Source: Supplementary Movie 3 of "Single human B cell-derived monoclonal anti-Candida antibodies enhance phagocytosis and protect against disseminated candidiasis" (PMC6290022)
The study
The authors clone antibody genes from single B cells of people who had recovered from Candida infection, make recombinant human IgG1 antibodies, and test how macrophages behave towards fungal cells pre-incubated with them.

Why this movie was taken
It is one of a set comparing different pre-treatments (antibodies, control IgG1, saline). Here live wild-type C. albicans yeast cells were pre-incubated with AB120, an antibody against Hyr1, a hyphal cell wall protein, then added to J774.1 mouse macrophages at about 3 fungal cells per macrophage, at 37 °C. Yeast are stained on their surface with FITC (green). Macrophages are loaded with LysoTracker Red, which labels acidic compartments (shown magenta). The authors use loss of FITC signal as their sign of complete engulfment. Single panel, fluorescence over a grey transmitted-light image; spinning disk confocal, one image per minute, first 60 min of the interaction, clock at top right. Scale bar 14 µm.

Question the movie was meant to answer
How do macrophages and AB120-treated yeast cells interact over the first hour, and how many yeast, if any, are taken up and when?

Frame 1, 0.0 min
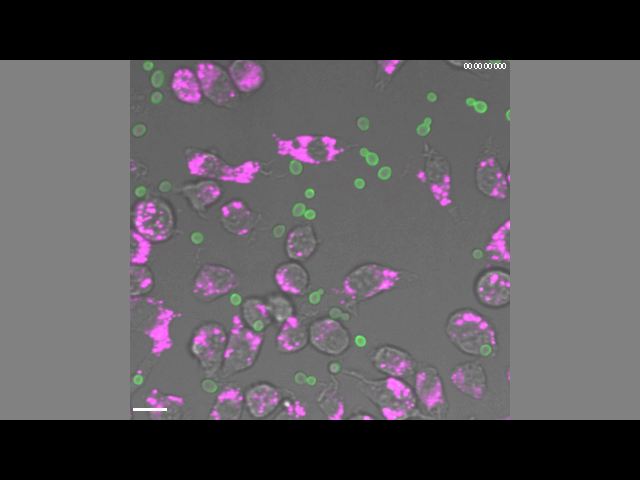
J774.1 macrophages meet live *C. albicans* here before most contacts have formed. A macrophage finds yeast by moving and probing, and binds them through receptors for wall sugars such as dectin-1, or through Fcγ receptors if IgG coats the surface. Actin then drives a membrane cup around the particle, and the sealed phagosome matures by fusing with lysosomes. The experiment asks whether AB120 speeds this up. Its target, Hyr1, is a hyphal wall protein, so yeast may carry little antibody until they germinate, and early uptake could depend mainly on wall sugars.

The fungi are still yeast: round to oval FITC-rimmed cells, several as mother-bud pairs, with no germ tubes. Most lie free between macrophages. A few touch or overlap one, including a yeast over a cell in the central cluster, but they keep their FITC signal, so by the authors' criterion none of these is fully engulfed. Any yeast already without FITC would not be counted.

The macrophages range from rounded to elongated, some with thin processes that could catch yeast. LysoTracker marks many acidic vesicles, their load varying widely between cells. None forms a clear ring around a yeast, so the acidic compartments appear not yet committed to fungal phagosomes.

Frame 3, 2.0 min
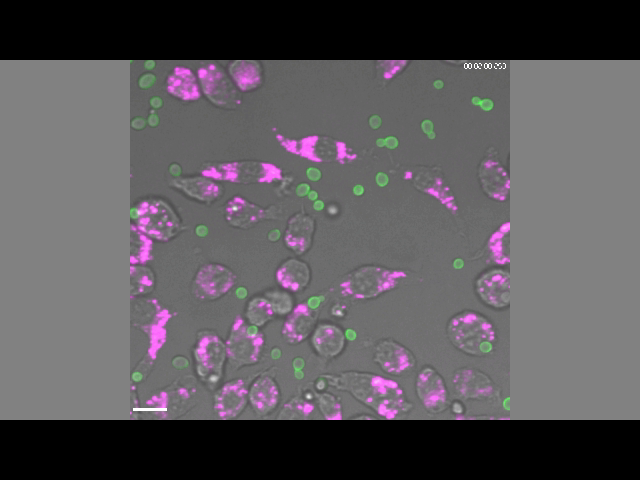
The macrophages are mostly still searching. One in the central cluster has moved up to a budding yeast and now touches the mother cell, with acidic vesicles packed near the contact. The FITC rim there is intact and no enclosing cup is resolved, so this is early contact rather than uptake.

Elsewhere, an elongated macrophage sends out a thin process that appears to reach a yeast by 1 min, then by 2 min is a short ruffle clear of it. That suggests a touch without firm capture, though free yeast also drift. Actin-driven polarisation is the likely cause.

The left macrophage of the lower-left cluster makes the first likely capture: a bright, unlabelled ball just beyond its lower process at 1 min lies within that process by 2 min. A mother-bud pair between two other macrophages loses its FITC at 1 min yet stays as two similar bright bodies, so such balls are probably yeast off the focal plane.

The yeast overlying the central cluster and the large macrophage farther right remain associated and FITC-positive, so they are probably bound but not sealed in. No germ tubes are visible.

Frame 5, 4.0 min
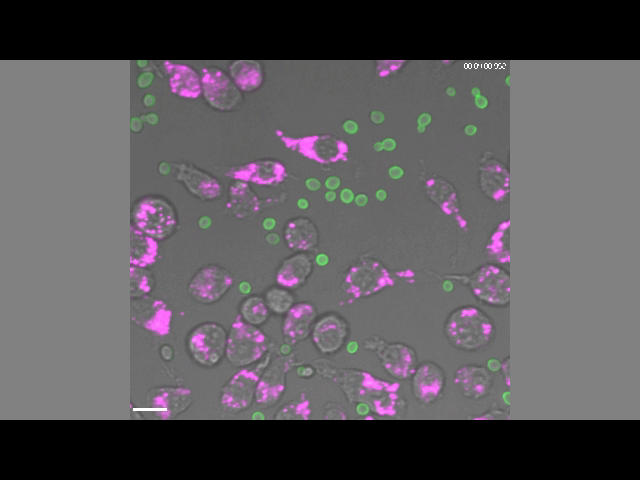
The macrophages are exploring quickly but holding few yeast. The budding yeast at the central macrophage has left that contact, and the yeast over the large macrophage farther right is gone from the cell, with one now just outside its edge. My earlier "probably bound" was too strong for those; overlap or weak, reversible contact fits better.

The best uptake candidate is in the lower-left cluster. The ball caught by the macrophage's lower process sits at the cell edge at 3 min and is a small round outline inside it at 4 min, consistent with a retracting process and a closing actin cup. A free yeast nearby becomes just such an unlabelled ball at 3 min and shows FITC again at 4 min, so lack of FITC does not exclude a fungus. The yeast over the central cluster also loses FITC by 4 min, but without an outline drift is equally plausible.

The macrophages keep remodelling: one at the edge extends a long, thin process close to a yeast, while elongated cells shorten. The fungi remain yeast, without germ tubes, so Hyr1-directed opsonisation may still be limited.

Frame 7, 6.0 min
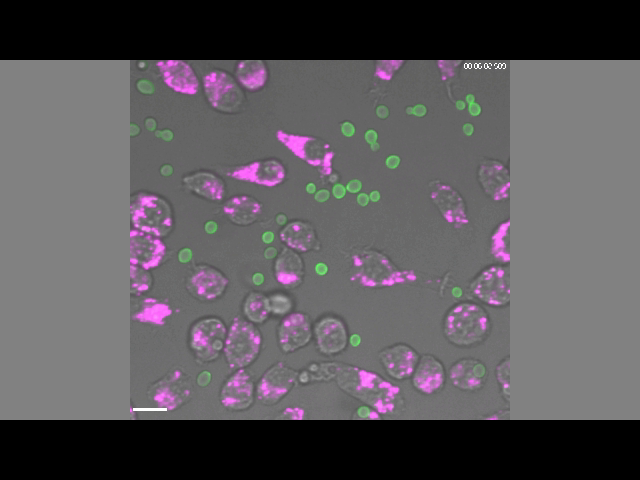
Macrophages are now taking up their first yeast. In the left macrophage of the lower-left cluster, the body caught by its process is a clear round outline inside the cell at 5 and 6 min, the best-supported uptake so far. Under the central cluster, a yeast at another macrophage's lower edge loses its FITC by 5 min yet stays there as a small round outline at 6 min, a second candidate.

Nearer the lower edge, a mother-bud pair loses FITC part by part between 4 and 5 min at the tip of a macrophage's ruffled process. By 6 min the two unlabelled bodies lie along the process, which is spreading over them. Focus affects FITC, so persistence of the bodies counts for more than loss of label.

A macrophage at the lower right goes from lying beside a yeast to overlapping it by 6 min. The yeast's FITC dims but persists, suggesting binding or partial enclosure.

An elongated macrophage pushes a lobe rich in acidic vesicles toward the free yeast group, probably by actin-driven protrusion. No LysoTracker ring has formed, so any new phagosome has yet to acidify visibly. No germ tubes are visible, so wall-sugar recognition could suffice.

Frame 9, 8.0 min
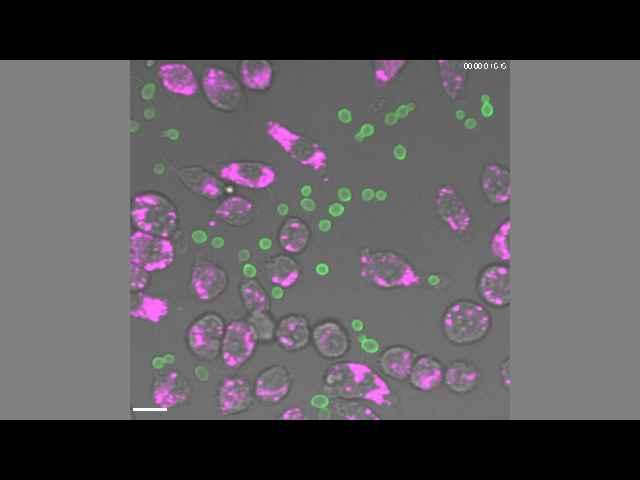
A macrophage captures a yeast with its process and reels it in. The elongated cell right of centre reaches a yeast beside its rounded neighbour by 7 min, then draws it about 9 µm toward its own body by 8 min, with the process surrounding it. Actin-driven protrusion followed by myosin-assisted retraction is the probable mechanism. FITC is still visible, so this is capture, not completed engulfment.

Lower down, a macrophage completes the clearest uptake yet. Its ruffled process has closed over the two unlabelled bodies of the former mother-bud pair by 7 min, and by 8 min it has shortened and carried both into the near end of the cell. The earlier outline in the lower-left macrophage also persists, as does the body at the lower edge of the central-cluster cell, strengthening both candidates. The overlapping lower-right yeast disappears by 7 min without leaving an outline, so drift remains possible.

One free yeast loses FITC at 7 min and regains it at 8 min without being engulfed. Focus may explain this, so FITC loss alone is weak evidence. No LysoTracker ring or germ tube is visible.

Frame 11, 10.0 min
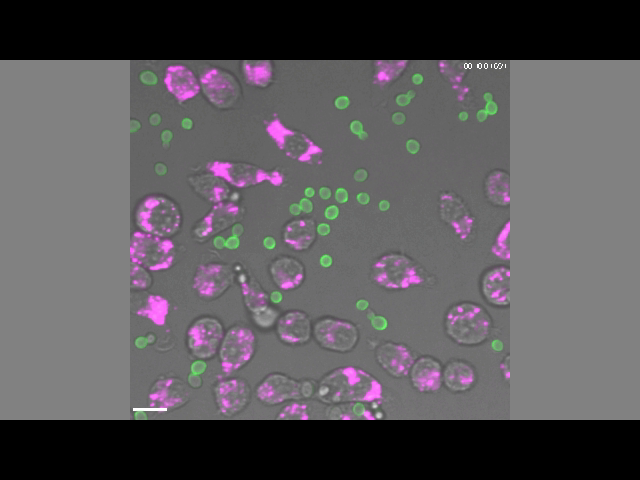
Uptake is now clearer, with three macrophages probably engulfing yeast within a minute or two of contact. In the elongated cell right of centre, the yeast held in its process dims by 9 min and loses FITC by 10 min, while the process shortens and the cell body rounds up. This fits closure of the phagosome, although no yeast outline is resolved inside the cell.

The macrophage below the upper-left pair pushes a process filled with acidic vesicles onto a yeast at 9 min. By 10 min that process is a broad lobe with a round, FITC-free region at its tip, and the three neighbouring yeast remain outside.

Between two macrophages at the lower edge, a brightly labelled yeast at 9 min becomes an unlabelled outline in almost the same place by 10 min, as the left cell extends toward it. Persistence of the outline argues against drift, but which cell is engulfing it is unclear.

Acidic vesicles line the lobe, but no complete LysoTracker ring shows acidified phagosomes. No germ tubes are visible.

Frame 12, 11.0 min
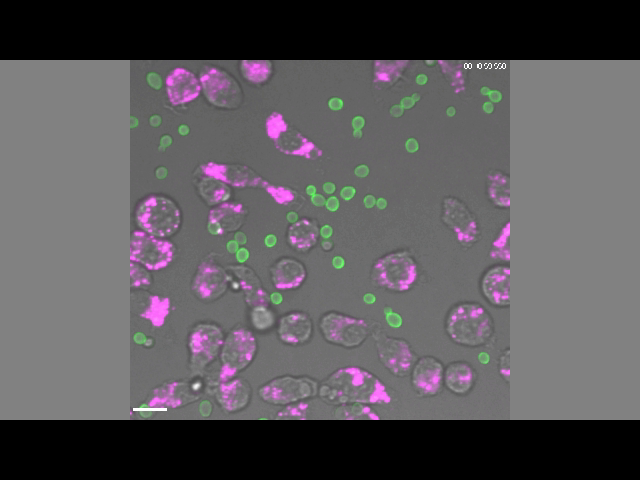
The macrophage below the upper-left pair hauls its captured yeast in. Its lobe shortens and the cell rounds up, bringing the round body to its lower edge with acidic vesicles pressed against both sides. Actin-myosin contraction probably drives the retraction, and the vesicles could be starting to dock, but no LysoTracker ring closes around it. A faint FITC rim is visible there, so my "FITC-free" reading at 10 min probably reflected focus, and complete engulfment is unproven.

At the lower edge, the left macrophage now surrounds the unlabelled outline, making it the likely engulfing cell. Lower left, two macrophages extend toward a mother-bud pair that is no longer in place, but a single yeast now lies just below, so displacement is as plausible as uptake.

The elongated macrophage of the upper-left pair stretches its vesicle-packed lobe on a thinning neck toward the free yeast, with a thin, clear ruffle leading. It has not captured any yet. No germ tubes are visible.

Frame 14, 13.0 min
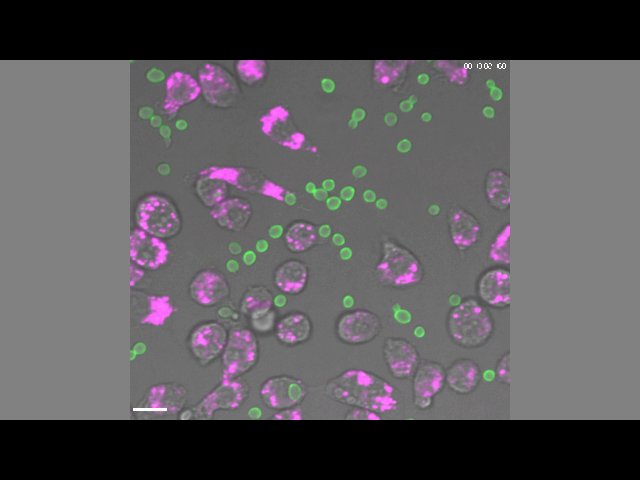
The macrophage below the upper-left pair may have completed an engulfment. The yeast at its edge loses its FITC rim by 12 min while the cell rounds up, and by 13 min a round, unlabelled region lies inside. That could be the phagosome or the nucleus, and no LysoTracker ring surrounds it. The rounded member of the pair itself probably takes in an unlabelled bright body: it sits at the cell's edge at 11 min, is pressed into it by 12 min and lies inside among acidic vesicles by 13 min.

At the lower edge, the body that the left macrophage surrounded shows an FITC-rimmed oval again at 12 min and stays with the cell as it pulls back. Either the cell holds it on its surface and focus caused the earlier loss, or it is enclosed in a phagosome that has not yet acidified, since engulfment itself need not remove FITC.

The elongated macrophage in the upper-left pair now touches a yeast, which has moved about 7 µm to the tip of its vesicle-packed lobe. Its leading ruffle may have caught and pulled it, but drift could also have brought it there. FITC remains, so this is contact only. No clear germ tubes are visible.

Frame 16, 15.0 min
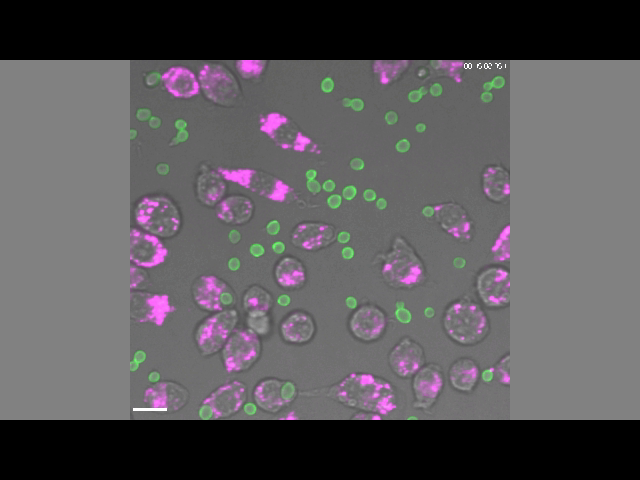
The rounded macrophage at mid-field completes another clear engulfment. At 13 min a bright yeast touches its edge. By 14 min the cell has lengthened over the yeast and FITC has dimmed, and by 15 min an unlabelled round outline sits inside that end. A persisting outline inside the cell argues against drift and fits an actin-driven cup closing within about two minutes. LysoTracker vesicles lie nearby without ringing it, so the phagosome is probably still young.

The elongated macrophage of the upper-left pair loses the yeast from its tip by 14 min. Only clear ruffles remain, leaving escape or uptake possible. Lower left, two macrophages compete for one budding yeast. Both send processes onto it at 14 min, and by 15 min the mother, with FITC restored, overlaps the upper macrophage, while a small unlabelled body, probably the bud, is at the tip of the lower one. Another macrophage, toward the right, migrates into contact with a yeast.

One free yeast carries a tapered, FITC-poor projection that moves with it. This could be new wall in an early germ tube, but a bud or attached material is also possible.

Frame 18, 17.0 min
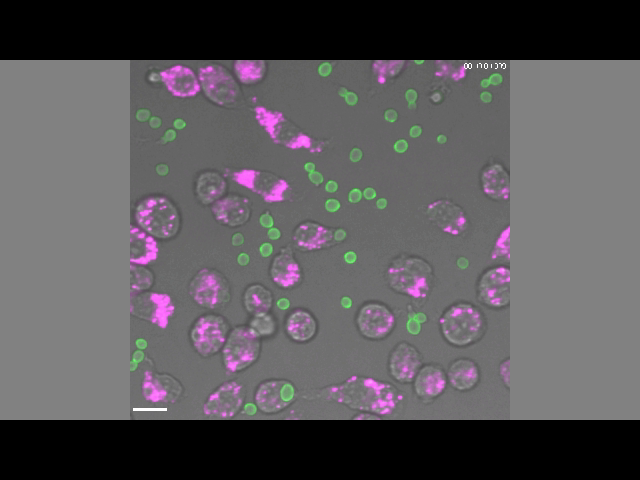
Several macrophages are now engulfing yeast at once. The mid-field macrophage that closed on a yeast at 15 min, now oval, goes straight for a second: it pushes a cone onto it by 16 min and wraps it by 17 min. The FITC dims but persists, so this is probably an actin-rich cup still open or only just closing. Farther right, the macrophage that had reached its yeast overlaps it at 16 min, then rounds up as FITC vanishes by 17 min: probable uptake, though no outline is resolved. Lower left, the upper of the two competing macrophages keeps the mother yeast, whose FITC fades to a faint trace by 17 min.

A rounded cell below the oval one sends a new clear protrusion toward free yeast. At the lower edge, the oval yeast stays brightly FITC-rimmed on its macrophage, so it is either still bound at the surface or in a compartment that has not acidified. No LysoTracker ring has closed.

Small FITC-poor nubs now mark a few free yeast, and a very fine unstained line leaves the bud of one in the upper field. These could be new wall from buds or early germ tubes, where Hyr1 could later appear.

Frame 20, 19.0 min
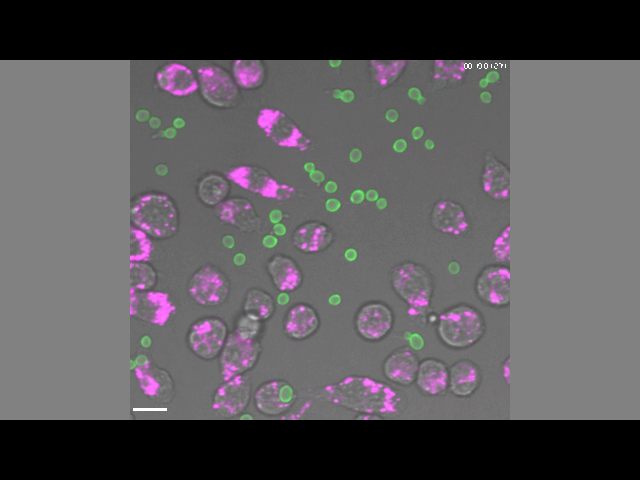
The oval mid-field macrophage probably finishes closing its second cup. The yeast it had wrapped fades by 18 min and loses FITC by 19 min, while the cell end rounds over a clear, yeast-sized region. That puts contact to apparent sealing at about three minutes, though the outline is too faint to exclude a yeast out of focus.

The macrophage below the upper-left pair, which may have taken up a yeast at 9–13 min, now shows a small, roughly yeast-sized LysoTracker ring. This is a candidate for an acidified phagosome, but chance vesicle clustering could look the same. The cell keeps hunting, spreading a clear, vesicle-poor lamella toward the free yeast, probably by actin polymerisation.

The rounded cell below the oval one withdraws its protrusion without a catch. At the lower-left corner, a macrophage's vesicle-tipped process reaches a yeast, whose FITC dims but persists, so this is contact. The lower-edge oval remains labelled on its macrophage.

One budding yeast in the upper field now extends a thin, unstained filament about 3 µm beyond its bud, the first probable germ tube. Free yeast also shift much less between frames than in the first ten minutes, which fits settling or adhesion.

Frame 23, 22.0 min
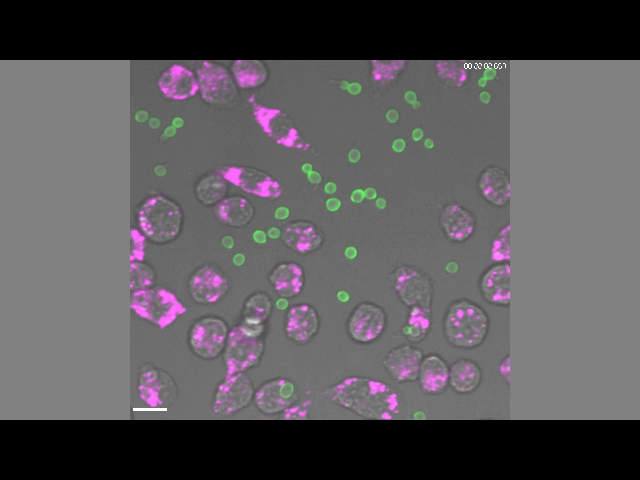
The macrophage at the lower-left corner takes two yeast in turn. The first loses FITC by 20 min as the cell's process covers it, and an unlabelled body remains in its place at 21 min while the second touches the tip. By 22 min the second has lost most of its FITC too, and the cell has rounded up around a small round outline bordered by acidic vesicles.

The elongated macrophage right of centre captures a second target, the budding yeast below it. Its acidic tip reaches down by 21 min and wraps the pair by 22 min, with LysoTracker vesicles crowded into the process. Actin probably drives the extension while vesicles travel in behind it. FITC persists on a small part, probably the bud; the mother's rim had already faded before the process arrived, so sealing is unproven. A round outline in the oval mid-field macrophage supports its earlier engulfment.

The possible LysoTracker ring is lost by 21 min as that macrophage retracts its lamella, so chance clustering is now more likely. The lower-edge oval loses FITC at 21 min and regains it at 22 min, showing that brief loss does not prove engulfment. The upper-field filament has grown to about 5 µm, so germ tubes are now elongating.

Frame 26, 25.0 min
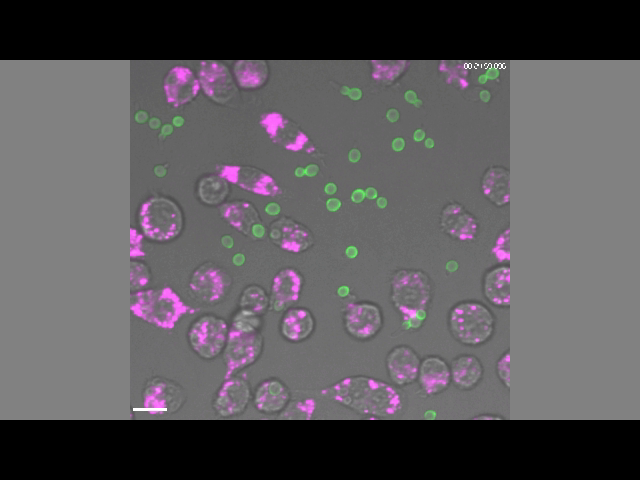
The oval mid-field macrophage takes in a third yeast in the clearest sequence yet. It pushes a narrow process onto the nearer of two touching yeast by 23 min, draws its body over that cell by 24 min, and holds it as an almost FITC-free outline inside its blunt end by 25 min. Actin-driven cup closure probably does this within about three minutes. LysoTracker vesicles stay deeper in the cell, so the phagosome is probably not yet acidified.

The second yeast is left outside and keeps its FITC; a macrophage from the opposite side extends and reaches it by 25 min. The rounded macrophage below the oval one also extends over a yeast, whose FITC fades abruptly by 25 min, consistent with an early cup.

Right of centre, the macrophage shortens and pulls the budding yeast to its edge, but FITC-labelled parts reappear outside, so capture is incomplete. The lower-edge oval is now faint and lies within its macrophage's outline, making uptake likelier, though its FITC has flickered before.

The fungi have changed too. A second budding yeast shows a fine filament at 23 min, and free yeast now move only about 0.3 µm a minute, against 2–4 µm early on. They are probably adhering as they germinate, though settling alone could hold them.

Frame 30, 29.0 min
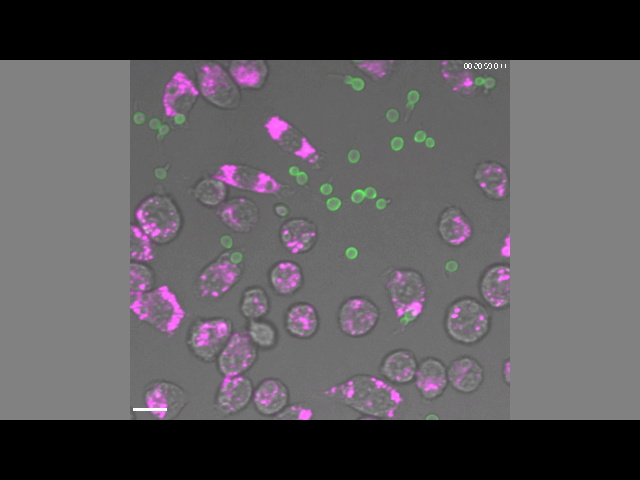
The lower-edge macrophage finally encloses its oval yeast. FITC is gone by 26 min, about 14 min after the oval reappeared on the cell, but a round outline stays inside and LysoTracker vesicles gather along it by 28–29 min. Lysosomes are probably docking there.

Two others finish in a couple of minutes. The macrophage opposite the oval mid-field cell keeps its FITC-bright yeast at its end through 26 min; by 27 min FITC is gone, but a round outline remains inside. The rounded cell left of the budding-yeast captor pushes a vesicle-rich process onto a free yeast by 26 min, draws it in by 27 min and loses its FITC by 28 min. A yeast between macrophages also loses most of its FITC while remaining outside, so FITC loss alone can mislead.

In the lower-left cluster, LysoTracker encircles a round space at 28 min and grows stronger, inside as well as around it, at 29 min, the best candidate yet for an acidifying phagosome. Right of centre, the budding yeast remains only partly enclosed.

More free yeast now extend thin, FITC-poor filaments; the first has reached about 7 µm. These are probably germ tubes built from unstained new wall, where Hyr1 could appear; whether enough AB120 remains to bind it is unknown.

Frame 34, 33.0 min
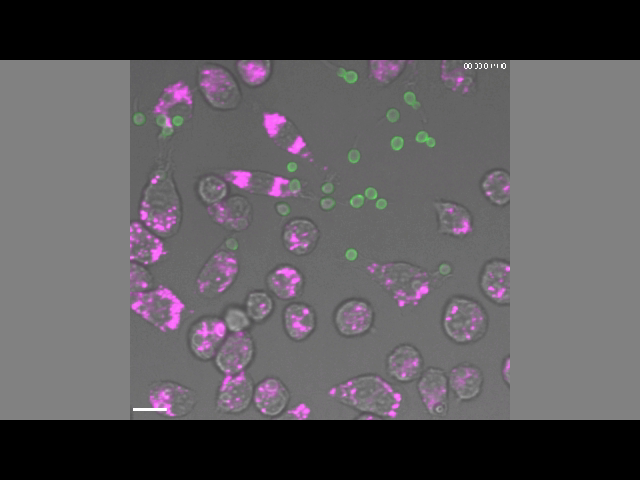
Macrophages are now clearing yeast in quick succession, including a germinating one. The large round cell at the left lengthens toward a yeast bearing a thin filament, touches it by 32 min and has it largely FITC-free at its tip by 33 min. A short filament therefore does not prevent capture, though sealing is unproven.

The lower-right macrophage gives stronger evidence: it reaches a labelled yeast by 32 min and by 33 min holds an unlabelled round outline in that end, consistent with actin-driven cup closure. Right of centre, the budding yeast loses its remaining FITC by 30 min and a round outline lies inside the captor by 33 min, supporting uptake; the cell then spreads and reaches another yeast. A mother-bud pair at the upper-right macrophage also fades by 32 min, without a clear outline. The upper-left macrophage pushes a lobe packed with acidic vesicles onto a cluster of yeast and touches three by 33 min, all still labelled.

Feeding does not stop the hunt: the cell below the upper-left pair loses one yeast's FITC at 32 min while contacting a second. The elongated cell's acidic tip now overlaps a still-labelled yeast. The LysoTracker-rich compartment in the lower-left cluster persists and brightens, which fits continuing lysosome fusion.

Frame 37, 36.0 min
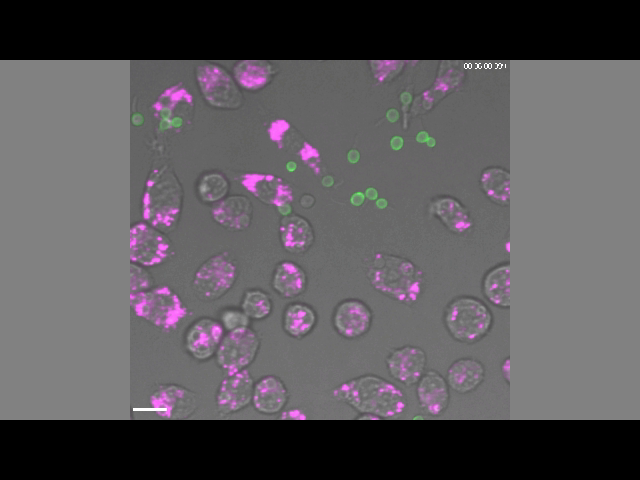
Capture and closure are now fast enough for one macrophage to take yeast from opposite sides. The cell right of centre reels in the yeast on its right-hand process by 34 min and loses its FITC by 35 min. Meanwhile, a vesicle-tipped process reaches a second yeast at 34 min, pulls it to the body at 35 min and seals it apparently by 36 min, leaving a new unlabelled outline at that end. The outline on the other side was already there at 33 min and is probably the budding yeast, so the right-hand uptake rests on FITC loss alone.

Acidification is now visible in places. LysoTracker appears in and beside that older outline, and at lower right it covers the yeast taken in at 32–33 min by 36 min. Since acid dims FITC, some losses of label may report acidification as well as closure.

The oval macrophage left of centre engulfs its tip yeast by 36 min. The elongated, banded macrophage's neighbour shortens as its overlapping yeast loses FITC, then contacts another. A yeast ahead of it is FITC-free by 34 min while still outside, so FITC loss again overcounts.

At the upper right, a macrophage stretches toward a yeast whose unlabelled projection is now plainly a germ tube, exposing new wall where Hyr1 could appear.

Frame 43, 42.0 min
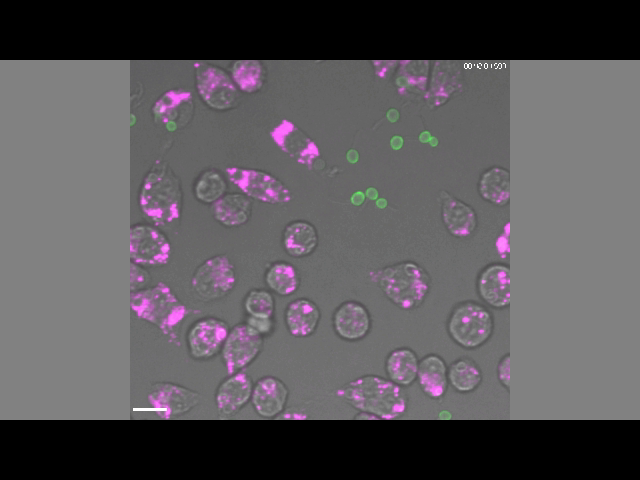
Two macrophages at the upper right catch the same germinating yeast at opposite ends. One closes its tip on the germ tube by 37–38 min, while its neighbour has the FITC-labelled mother cell at its edge from 39 min. Neither encloses it, and the mother's FITC dims but persists.

The elongated macrophage of the left-of-centre pair probably clears two yeast in succession. FITC on the yeast at its lower tip fades and is gone by 38 min, while the cell gathers the unlabelled body ahead of it to its edge. By 42 min neither protrudes and the macrophage is a smooth spindle, consistent with cup closure followed by actin remodelling.

Its banded neighbour draws a yeast under its body by 38 min and loses its FITC by 39 min. Another yeast at its tip also loses FITC, but a round body still lies outside there, so uptake is unproven. At the upper left, two of three clustered yeast lose FITC.

Acidified phagosomes are now more convincing. The round LysoTracker-rich compartment in the lower-left macrophage persists, while the lower-right macrophage's yeast outline is filled and rimmed by LysoTracker at 38–42 min. Yet other outlines in the same lower-left cell stay unlabelled, so phagosomes mature unevenly even within one macrophage. Some of the remaining free yeast bear longer germ tubes.

